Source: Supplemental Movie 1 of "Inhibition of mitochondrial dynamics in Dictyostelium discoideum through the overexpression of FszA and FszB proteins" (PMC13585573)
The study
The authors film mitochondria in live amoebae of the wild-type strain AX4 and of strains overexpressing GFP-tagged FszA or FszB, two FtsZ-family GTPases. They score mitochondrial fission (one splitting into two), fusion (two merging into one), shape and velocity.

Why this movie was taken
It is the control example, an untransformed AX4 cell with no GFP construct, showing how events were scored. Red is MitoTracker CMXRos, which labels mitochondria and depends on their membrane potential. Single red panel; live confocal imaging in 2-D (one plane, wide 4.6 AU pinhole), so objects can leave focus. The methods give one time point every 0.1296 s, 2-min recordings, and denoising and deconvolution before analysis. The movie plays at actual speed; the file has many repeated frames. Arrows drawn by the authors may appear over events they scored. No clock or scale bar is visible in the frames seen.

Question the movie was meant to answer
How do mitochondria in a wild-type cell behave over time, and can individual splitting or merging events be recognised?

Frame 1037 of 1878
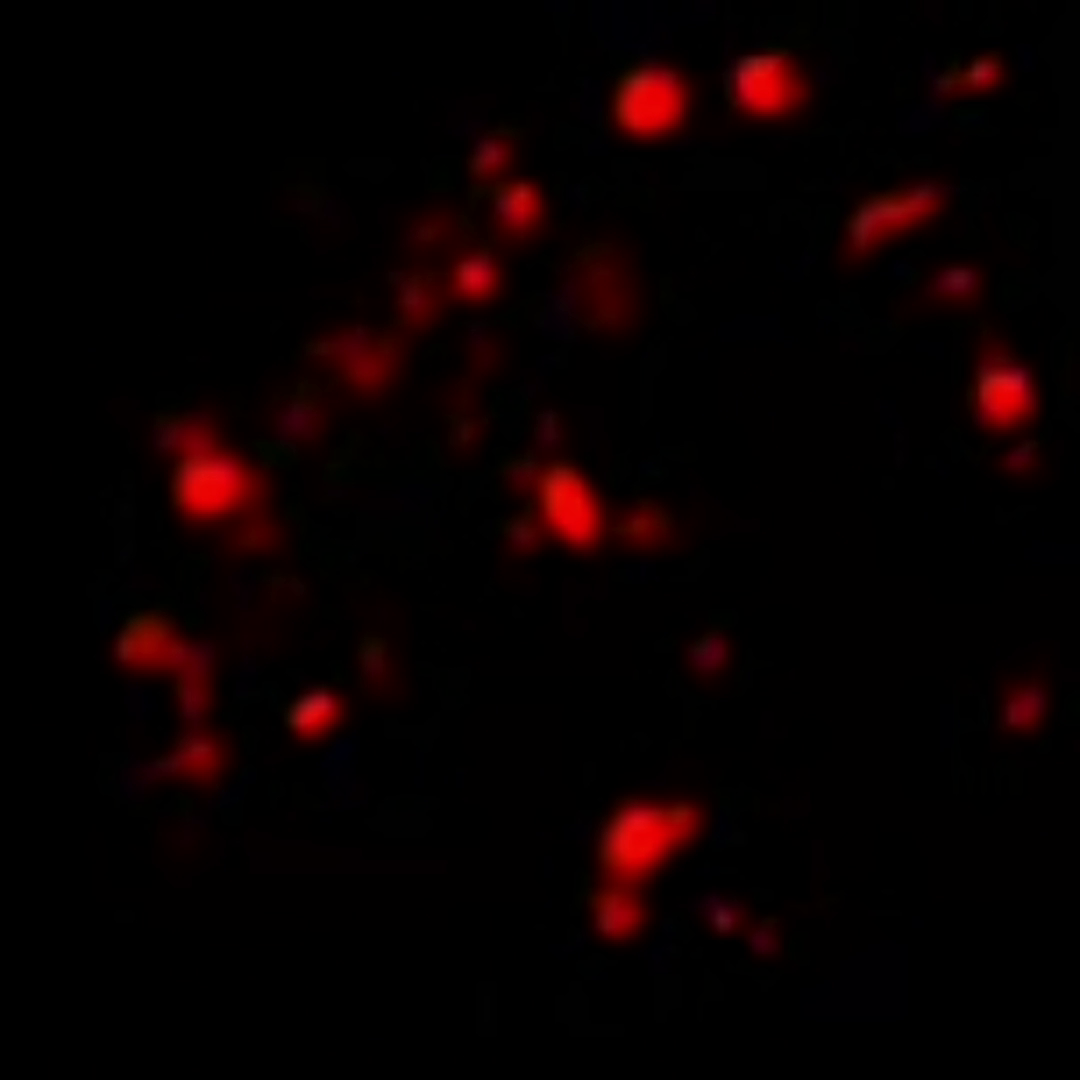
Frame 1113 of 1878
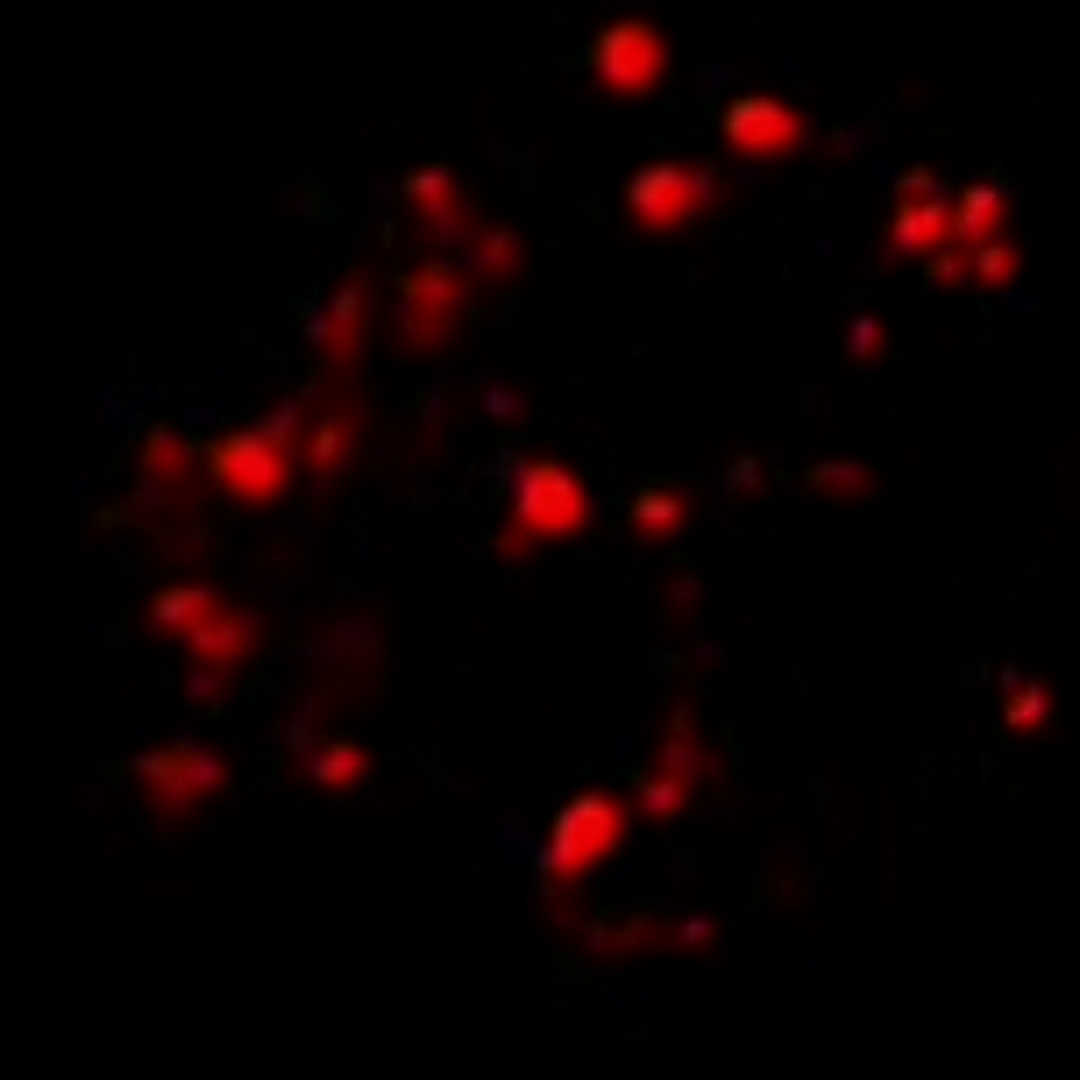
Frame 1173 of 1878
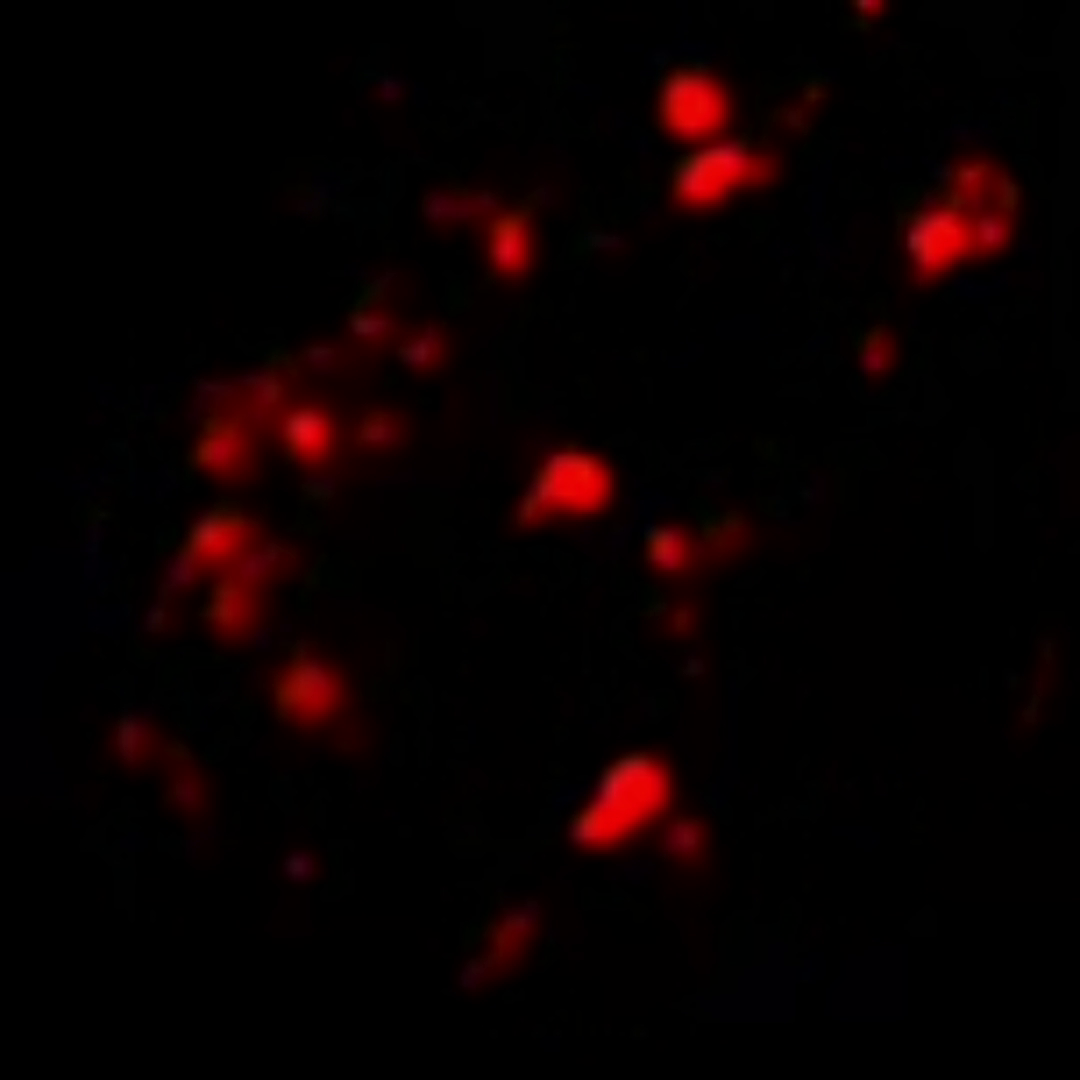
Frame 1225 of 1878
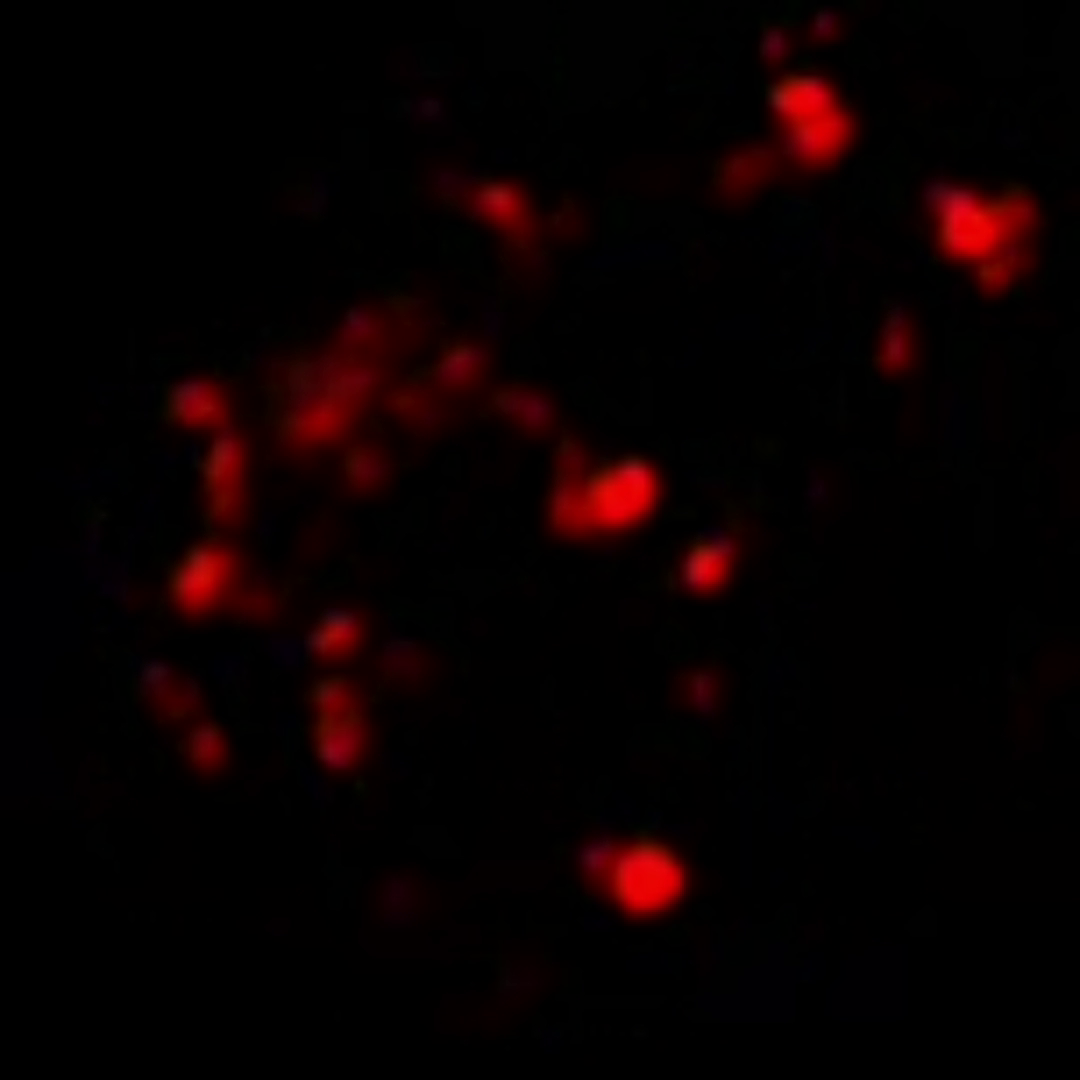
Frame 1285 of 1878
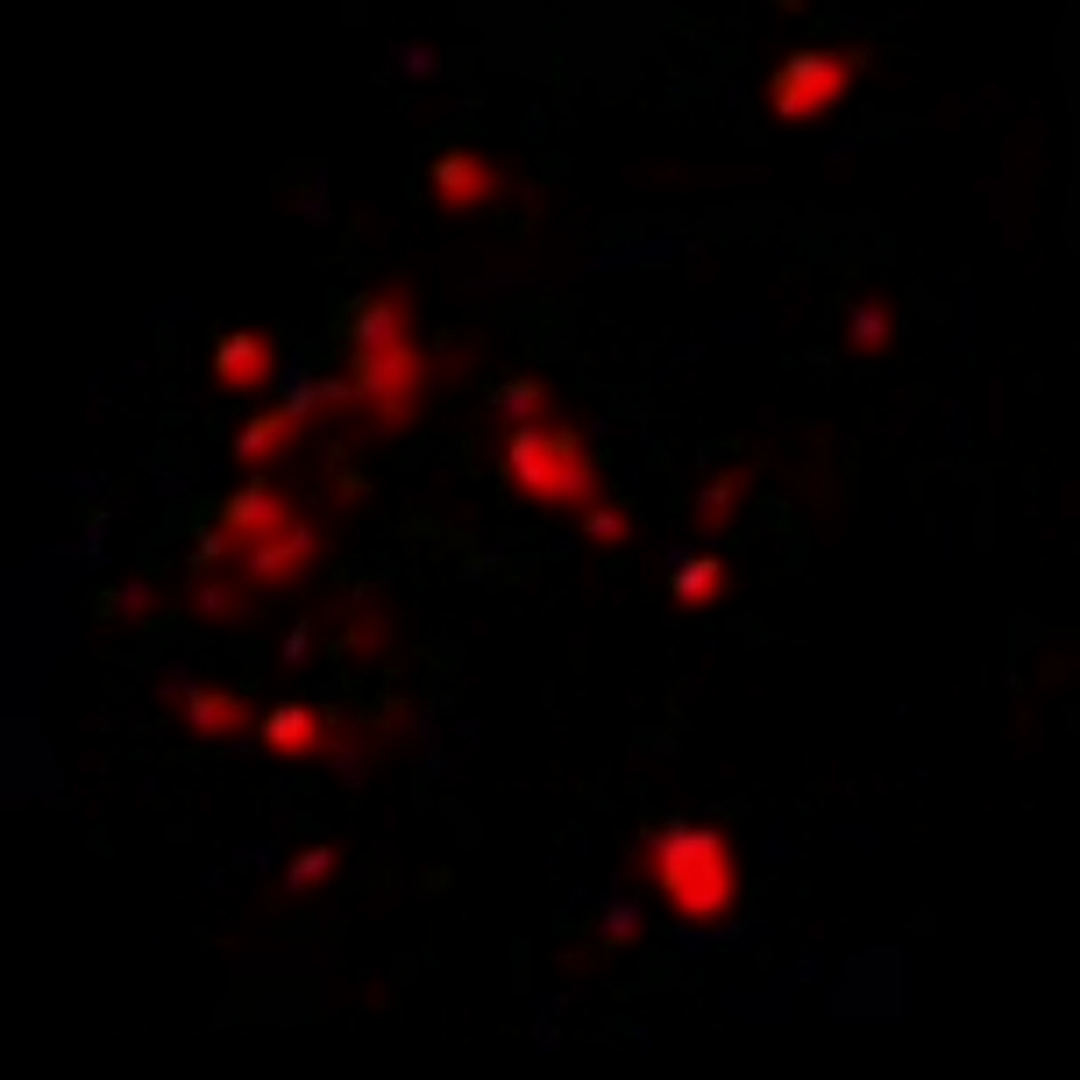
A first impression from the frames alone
One mitochondrion appears to stretch and pinch several times, recoiling each time, before two bodies finally part. Seen: the organelle is two touching spheres at 1073, a tapered oval at 1113, elongated at 1126, waisted at 1173, compact at 1180, a thick segmented rod at 1389-1394, stout again at 1448, and two spheres at 1501 and 1555. The notes describe these as separate episodes. Read as one history, they suggest repeated attempts at division, with roughly 2-8 s between stretched states (clip about 62 s for 1878 frames). Inference: scission may be a late step that often fails after stretching and constriction, so a waist would be a poor predictor of division. Tension on the membrane might also cause waists without any division machinery. The main alternative is two stacked mitochondria that were separate throughout and rotated in and out of line with the focal axis.

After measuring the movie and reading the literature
Pinching mitochondrion is probably two tumbling mitochondria
What looked like one mitochondrion stretching and recoiling before dividing is more simply explained, in this one case, as two round mitochondria touching, tumbling and drifting in and out of focus, although the movie cannot prove they were separate.

The decisive test, whether contents are shared across the waist, cannot be run here: there is one plane, one dye and clipped brightness. What follows concerns one object in one cell.

The first reader saw a mitochondrion stretch, pinch and recoil repeatedly before two bodies parted. The outline changes are real: length swings between about 61 and 197 pixels and a waist comes and goes. They are not the record of one conserved body. At its most compact (1229-1257) the object has 14.4 units of signal and 3330 square pixels, the same as the single sphere left at the end (14.5 and 3288). The longest 'rod' arises in one 0.13 s step when a third small body appears at its end and signal rises 56%. At 1085-1113 one lobe fades before another forms. Those are three breaks in identity between 'attempts'.

Only 1413-1545, about 4.4 s, is an unbroken two-lobe record. There the axis turns about 118 degrees in the plane. Tilt toward the viewer, which would shorten the outline, is not measured, but a simulated rigid pair tilted through 90 degrees gives similar lengths, widths and signal. The gap at 1557-1577 is followed by touching again at 1581-1585 and then loss of one body from view.

Controls support this partly. In Video2 a red-only sphere and a GFP-positive neighbour made 5 stable joins and 5 stable partings in the red channel. They kept a waist nearly always, losing it in only 5% of 124 joined frames, so they copy joining and parting better than smoothing. Separate bodies at the top of the main movie touch and overlap, but do not part again in view. The simulation also misses: it predicts more saturated pixels in compact states than seen if the whole depth is collected, and fewer if the section is thin.

I therefore put two or three touching mitochondria at about 0.65 (inferred), one tumbling dumbbell that divides once at 0.2, repeated fusion and fission at 0.08, and repeated failed pinching at 0.06.

The paper's text and movie legends do not report this, and its arrows are elsewhere; its figures could not be opened. Repeated reversible constriction is known in mammalian cells and occurs in a fungus, and an earlier Dictyostelium study already tested focal-plane traffic. Nothing new is established. The narrow lesson is that in this object, and one pair in Video2, joined and parted outlines lasting several time points do not by themselves show fusion or fission. Whether this affects the paper's rates was not tested.

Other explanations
1. One dumbbell mitochondrion, tumbling as a unit and dividing once near 1541 (1 object): about 0.2. For: unbroken two-lobe record 1413-1545, waist 0.70-0.85 then 0.20. Against: outline touches again at 1581-1585; continuity across the waist untested. A dumbbell projects like two spheres, so the simulation does not separate the two.
2. Repeated fusion and fission of two bodies: about 0.08. For: such sequences are described in HeLa and MEF cells (PMC3359327). Against: no content marker; focus changes explain at least 3 of the transitions.
3. Repeated failed pinching with recoil (first reader): about 0.06. For: outlines do alternate, and loss of waist at 1433-1457 happens without loss of signal (25.7 AU). Against: 3 identity breaks among the episodes; volume test on 1409-1457 inconclusive (width 67-70 fits two overlapping spheres).
4. Noise or compression alone: below 0.01; changes are smooth over many frames. Clipping and manual contrast do exaggerate fused outlines.

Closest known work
PMC5472732 (opened, passages): nearest to the claim; spontaneous, repetitive, reversible constriction of the mitochondrial inner compartment associated with later division, in neurons and other mammalian cells. Differs: long mitochondria, matrix markers, spatially conserved sites.
PMC3492061 (opened, passages): nearest in organism; Dictyostelium fission/fusion assay with a three-plane flattened z-stack check for focal-plane traffic and a hotspot that fuses then divides. No repeated pinching.
PMC9410301 (opened, passages): spontaneous transient constrictions in Aspergillus.
PMC3359327 (opened, passages): fusion-fission sequences in HeLa/MEF, checked with 3-D and photoactivated GFP.
PMC4801864: keyword search inside it found no match. PMC7016976: seen in search only.
LEFT AS NEW: nothing established; only an untested possibility of a long-lived neck in Dictyostelium.

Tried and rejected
Repeated or spliced frames: rejected. Volume conservation at 1409-1457: inconclusive. Saturated fraction as a stacking test: fits neither full-depth nor thin-section simulation. First colour control counted 14 joins and 14 partings; with a 3-frame persistence rule it falls to 5 and 5, which is the number used. Cell-wide mixed-colour outlines in Video2: 33 encounters of at least 3 kept frames, 22 with a waist below 0.85, 8 with both a waist and none; not used as proof, because a GFP punctum can sit on one mitochondrion. Top pair as a full control: it overlaps but does not re-part. Arrow at 1061-1089 as marking this object: rejected.

